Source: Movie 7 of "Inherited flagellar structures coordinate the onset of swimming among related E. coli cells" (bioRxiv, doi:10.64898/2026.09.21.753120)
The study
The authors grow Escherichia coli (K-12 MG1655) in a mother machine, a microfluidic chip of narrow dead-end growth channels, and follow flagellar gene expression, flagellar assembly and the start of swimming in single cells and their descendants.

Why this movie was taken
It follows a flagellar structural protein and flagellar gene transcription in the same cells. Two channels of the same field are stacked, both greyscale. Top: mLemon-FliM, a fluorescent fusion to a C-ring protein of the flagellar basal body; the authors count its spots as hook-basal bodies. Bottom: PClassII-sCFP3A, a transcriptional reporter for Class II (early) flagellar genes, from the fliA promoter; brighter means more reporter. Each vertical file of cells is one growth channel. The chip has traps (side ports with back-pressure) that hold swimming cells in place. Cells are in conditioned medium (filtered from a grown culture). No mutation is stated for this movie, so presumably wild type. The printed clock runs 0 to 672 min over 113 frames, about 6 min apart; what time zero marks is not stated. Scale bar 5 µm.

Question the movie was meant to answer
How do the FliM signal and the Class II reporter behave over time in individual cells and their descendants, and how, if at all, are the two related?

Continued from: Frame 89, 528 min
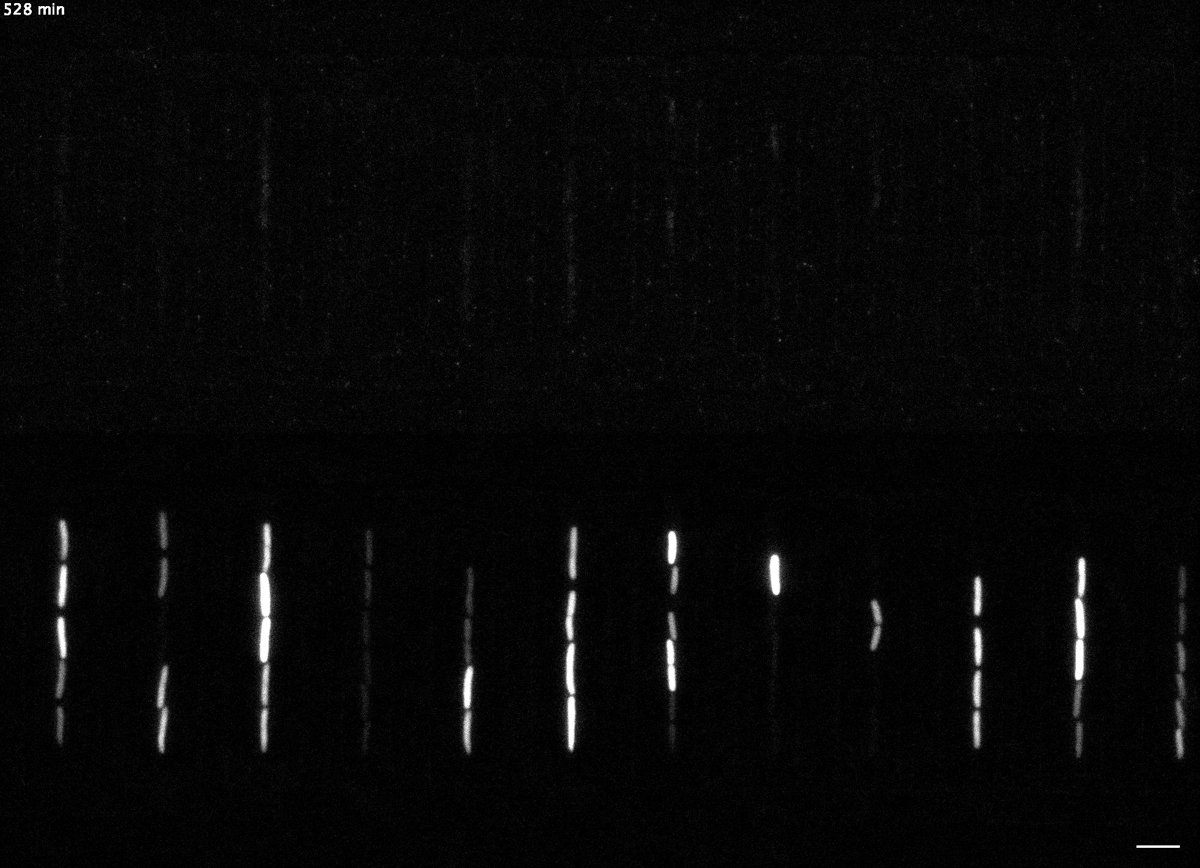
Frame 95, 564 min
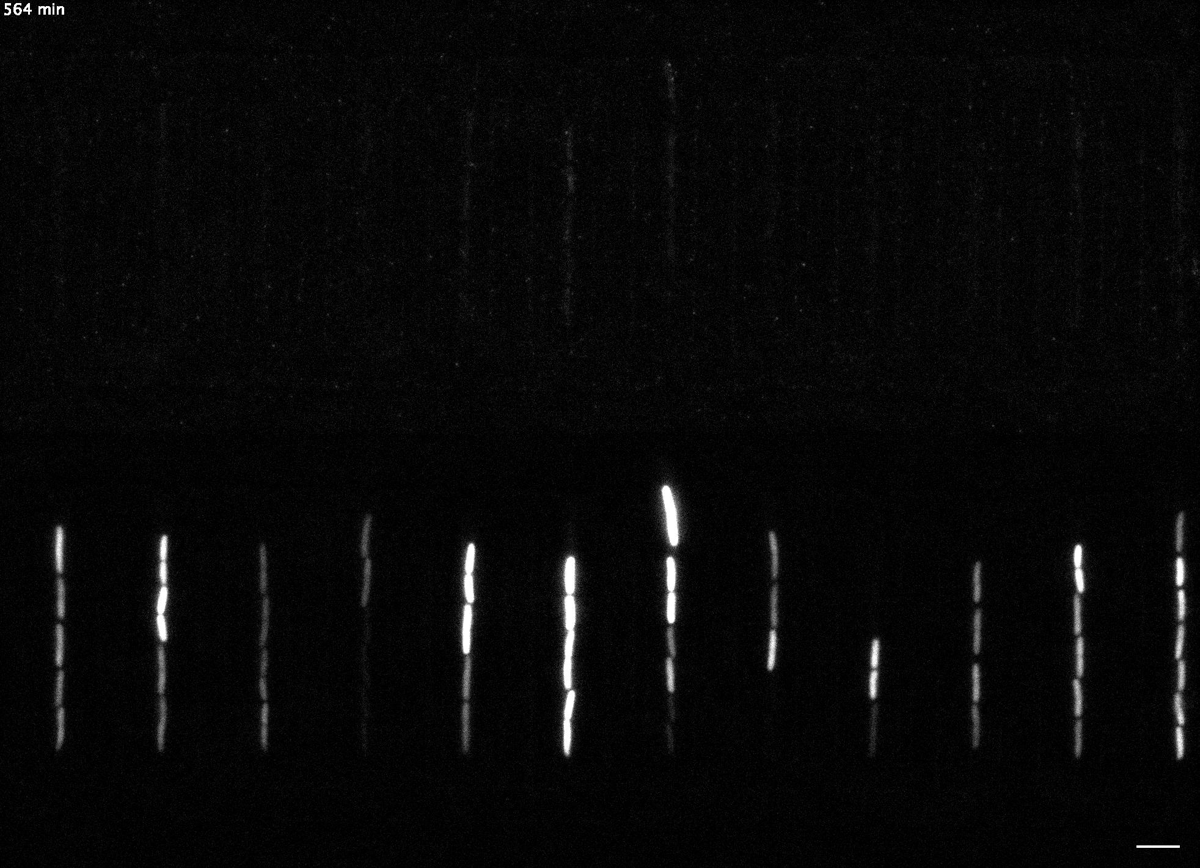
Class II activity passes from departing branches to kin deeper in the same channels. In the nearly dark file, the pair that switched on around 528 min saturates by about 534–540 min, carries clear FliM along both cells from 540 min, then leaves between 552 and 558 min. Behind it, a previously dim cell brightens from about 540 min into a second pair, so close relatives can pulse one after another rather than together.

The haloed older branch loses its last bright cell between 558 and 564 min, leaving dim kin, and the lone intense cell leaves its file by 540 min. Elsewhere, two saturated cells advance together. The rear one divides by 558 min while the front one elongates and protrudes from the mouth with clear FliM, so similarly loaded kin differ in division timing.

The far-end file brightens in most cells, with only faint FliM by 564 min. The most uniformly active file stays saturated and grainy for FliM, indicating continued synthesis. Two others dim gradually, probably by dilution.

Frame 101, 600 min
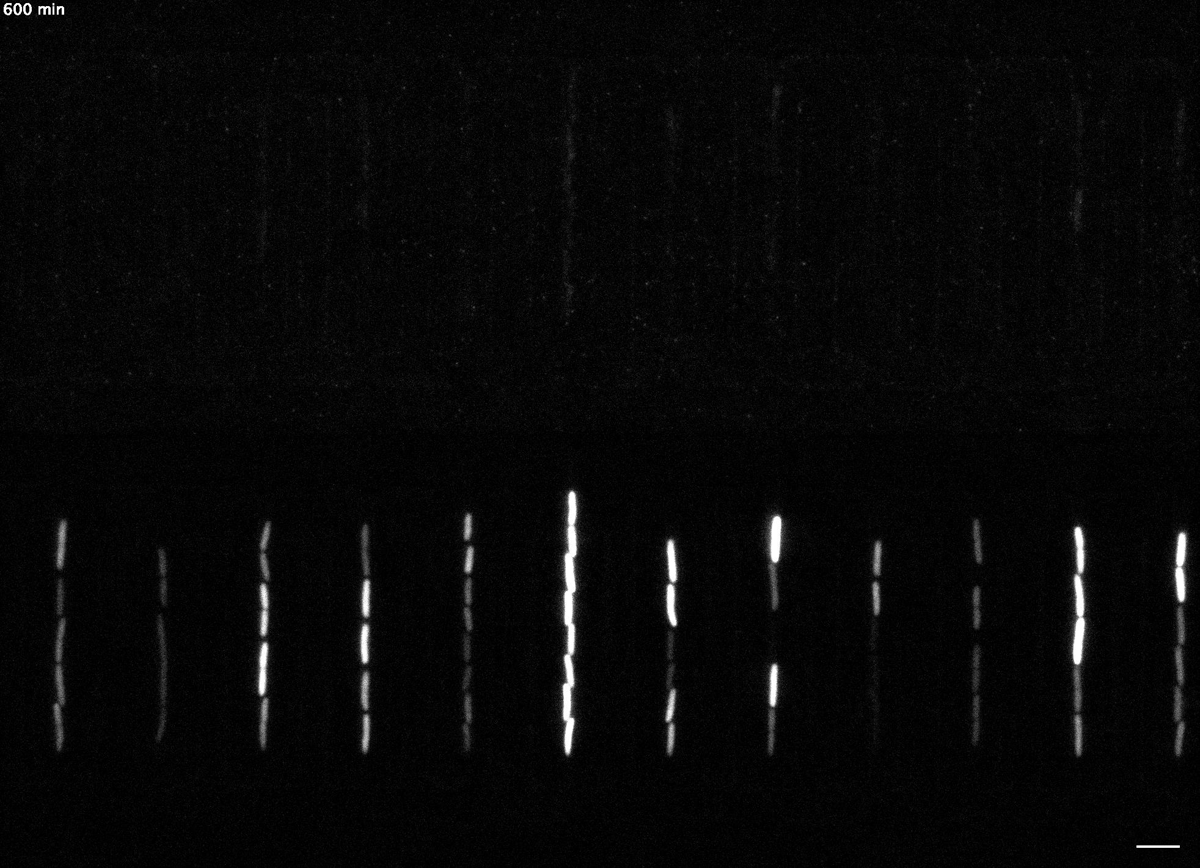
Class II promoters switch on mainly in deep-lying, previously dim branches, at different rates and with different FliM yields. In one file, moderate front cells leave by 576 min and the nearly dark closed-end kin then brighten together, most reaching bright reporter by 594–600 min with faint FliM. As in the coordinated file at 408 min, this fits a shared upstream state, though that remains a guess. In another, a single closed-end cell leads from about 576 min and its neighbours follow.

The uniformly active file falls to four cells by 576 min, then roughly doubles by 600 min without losing saturation, and FliM lines its whole length, so synthesis is keeping pace with growth. A different branch saturates mid-file, and one of its cells holds the strongest FliM patch at 600 min. By contrast, the second pair in the nearly dark file dims with little FliM, suggesting a short pulse diluted by growth.

The protruding FliM-positive cell is gone by 570 min, and two other files lose their bright pairs by 588–594 min; swimming is unproven.

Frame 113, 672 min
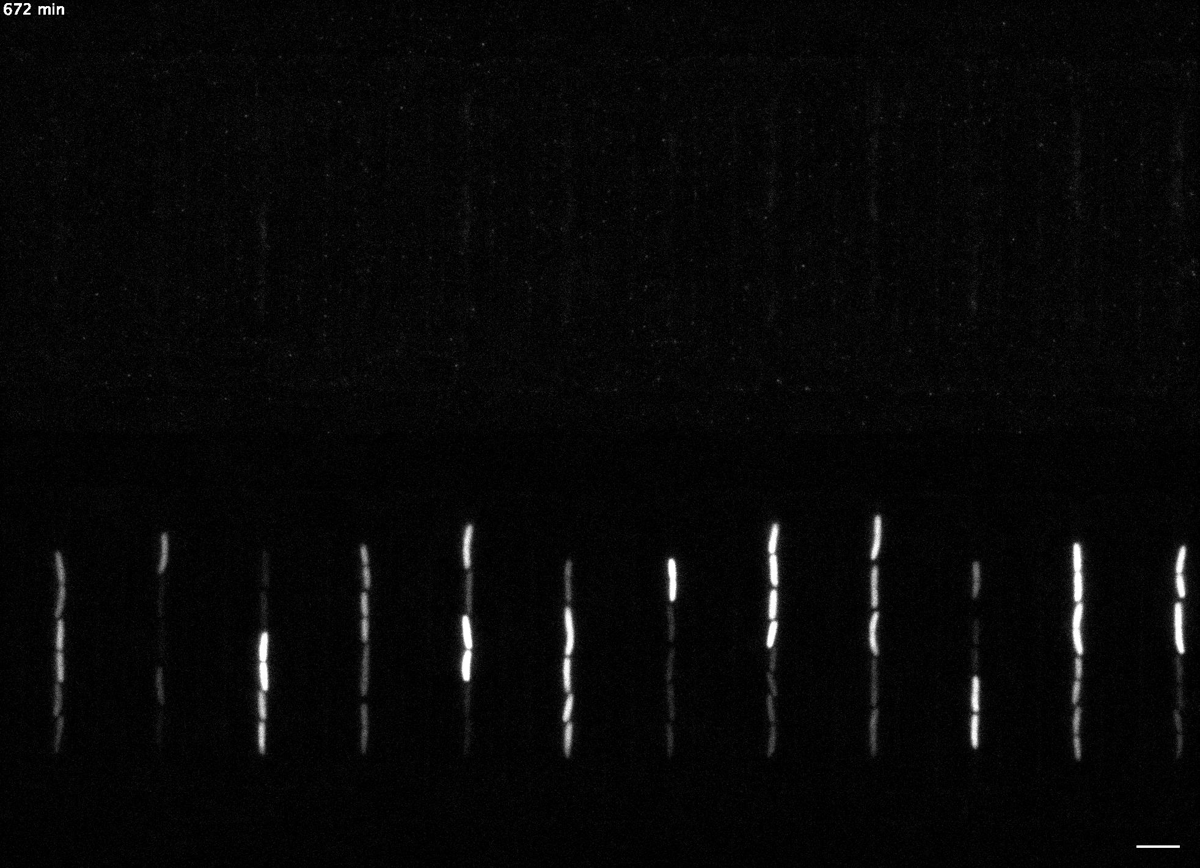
Class II promoters keep pulsing in separate branches to the end. The nearly dark file shows it best: after its short pulse fades, dark kin light up from about 618 min, and their bright branch carries FliM by 672 min. A closed-end pair elsewhere goes from dim at 648 min to saturated at 672 min, with faint FliM present throughout the rise, so accumulation keeps pace with transcription rather than clearly trailing it.

The strongest branches leave again. A haloed, FliM-rich cell is alone in front of dim kin at 624 min and gone by 636 min, while closed-end relatives found a new bright file. Another file builds a haloed, FliM-positive pair by 648–660 min; the halo is gone by 672 min, probably through exit. The uniformly active file dims in its front cells and its FliM fades, suggesting synthesis slowed.

Overall, FliM amount tracks Class II reporter amount through rise, inheritance and dilution, with no delay that 6 min frames can resolve, and discrete FliM puncta occur mainly in the most strongly active cells. Exact C-ring counts per cell and swimming remain unproven here.

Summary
In *E. coli*, FlhDC is known to activate Class II flagellar genes, including those for FliM and other basal-body proteins, and Class II reporters are known to pulse in single MG1655 cells [PMC13716390]. Here Class II transcription came in separate pulses throughout the 672 min, in cells sharing one medium. At 0 min some files were bright and others nearly dark, with almost no FliM visible. Pulses usually started in one cell or pair, grew into a bright branch through inheritance plus continued transcription, and ended by gradual dimming or by loss from the open end. Fading without cell loss fits lower synthesis and dilution by growth. FliM rose mainly in reporter-bright branches. It was clear by 18 min and grainy by 36–42 min in the first strong pulse, showed discrete puncta in several files at 78–162 min, and was strongest of all at 288–330 min. Kin often diverged within about a generation, although most of one file switched on together at 396–408 min. Dark lineages could pulse again: the nearly dark file activated at about 522, 540 and 618 min. FliM was generally fainter later, but so was the strongest reporter, and after the first 80 min or so FliM at a given reporter level showed no steady decline, so weaker pulses explain this better than bleaching.

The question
Within limits, the movie answers this. FliM amount and Class II reporter amount rise and fall together. The reporter saturates the display, but the glow around each cell still reports how bright it is. Estimated that way, FliM increases roughly in proportion to the reporter across its range (correlation about 0.8, positive in every file), although individual cells scatter. Cells that look equally saturated but differ in FliM mostly differ in hidden reporter. FliM usually becomes visible after the reporter (for example 168–192 and 480–492 min), but this is largely because its tag is dimmer. In closed-end cells matched for reporter level, FliM is higher while the reporter is rising than while it is falling, and the two are best aligned with FliM level with or about one frame ahead. Differences in fluorophore maturation or FliM bleaching could contribute. Diffuse FliM comes first and puncta follow within a few frames (264–288 min), as expected for assembly of C-rings. Detected puncta are about as rare in dim cells as between channels and reach about 0.4 per µm in the brightest, a lower bound because many overlap. Both signals are passed to apparent daughters (282–330 min). I could not follow single puncta reliably from frame to frame, so how hook-basal bodies are partitioned at division, and whether swimming follows, remain unanswered.

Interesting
First, FliM does not trail the *fliA* reporter, and in one cell it was visible before the reporter surged (264–270 min). The fusion may simply mature faster than sCFP3A, or the *fliL* operon, which contains *fliM*, may fire as early as *fliA*. Both operons respond to FlhDC and can also be transcribed by FliA [PMC4183435], so they need not be identical. I am fairly sure about the missing lag and unsure of the cause. Swapping the two fluorophores, with unsaturated imaging, would test it.

Second, kin sometimes activated almost together (396–408 min) or one after another (528–564 min). An inherited FlhDC state could prime relatives. The pattern is fairly clear, but the cause is a guess. An FlhDC reporter and lineage correlations, compared with unrelated cells, would test it.

Third, strongly loaded, FliM-positive cells often left abruptly (54–60, 126–132, 330–336 and 558–564 min). Emerging motility could drive departure and leave dim, slower-exporting kin behind, biasing which cells are sampled. I am unsure, because dim cells left too and flow and position matter. Exit rates matched for position in wild-type and *motA* mutant cells, with faster imaging, would separate these.

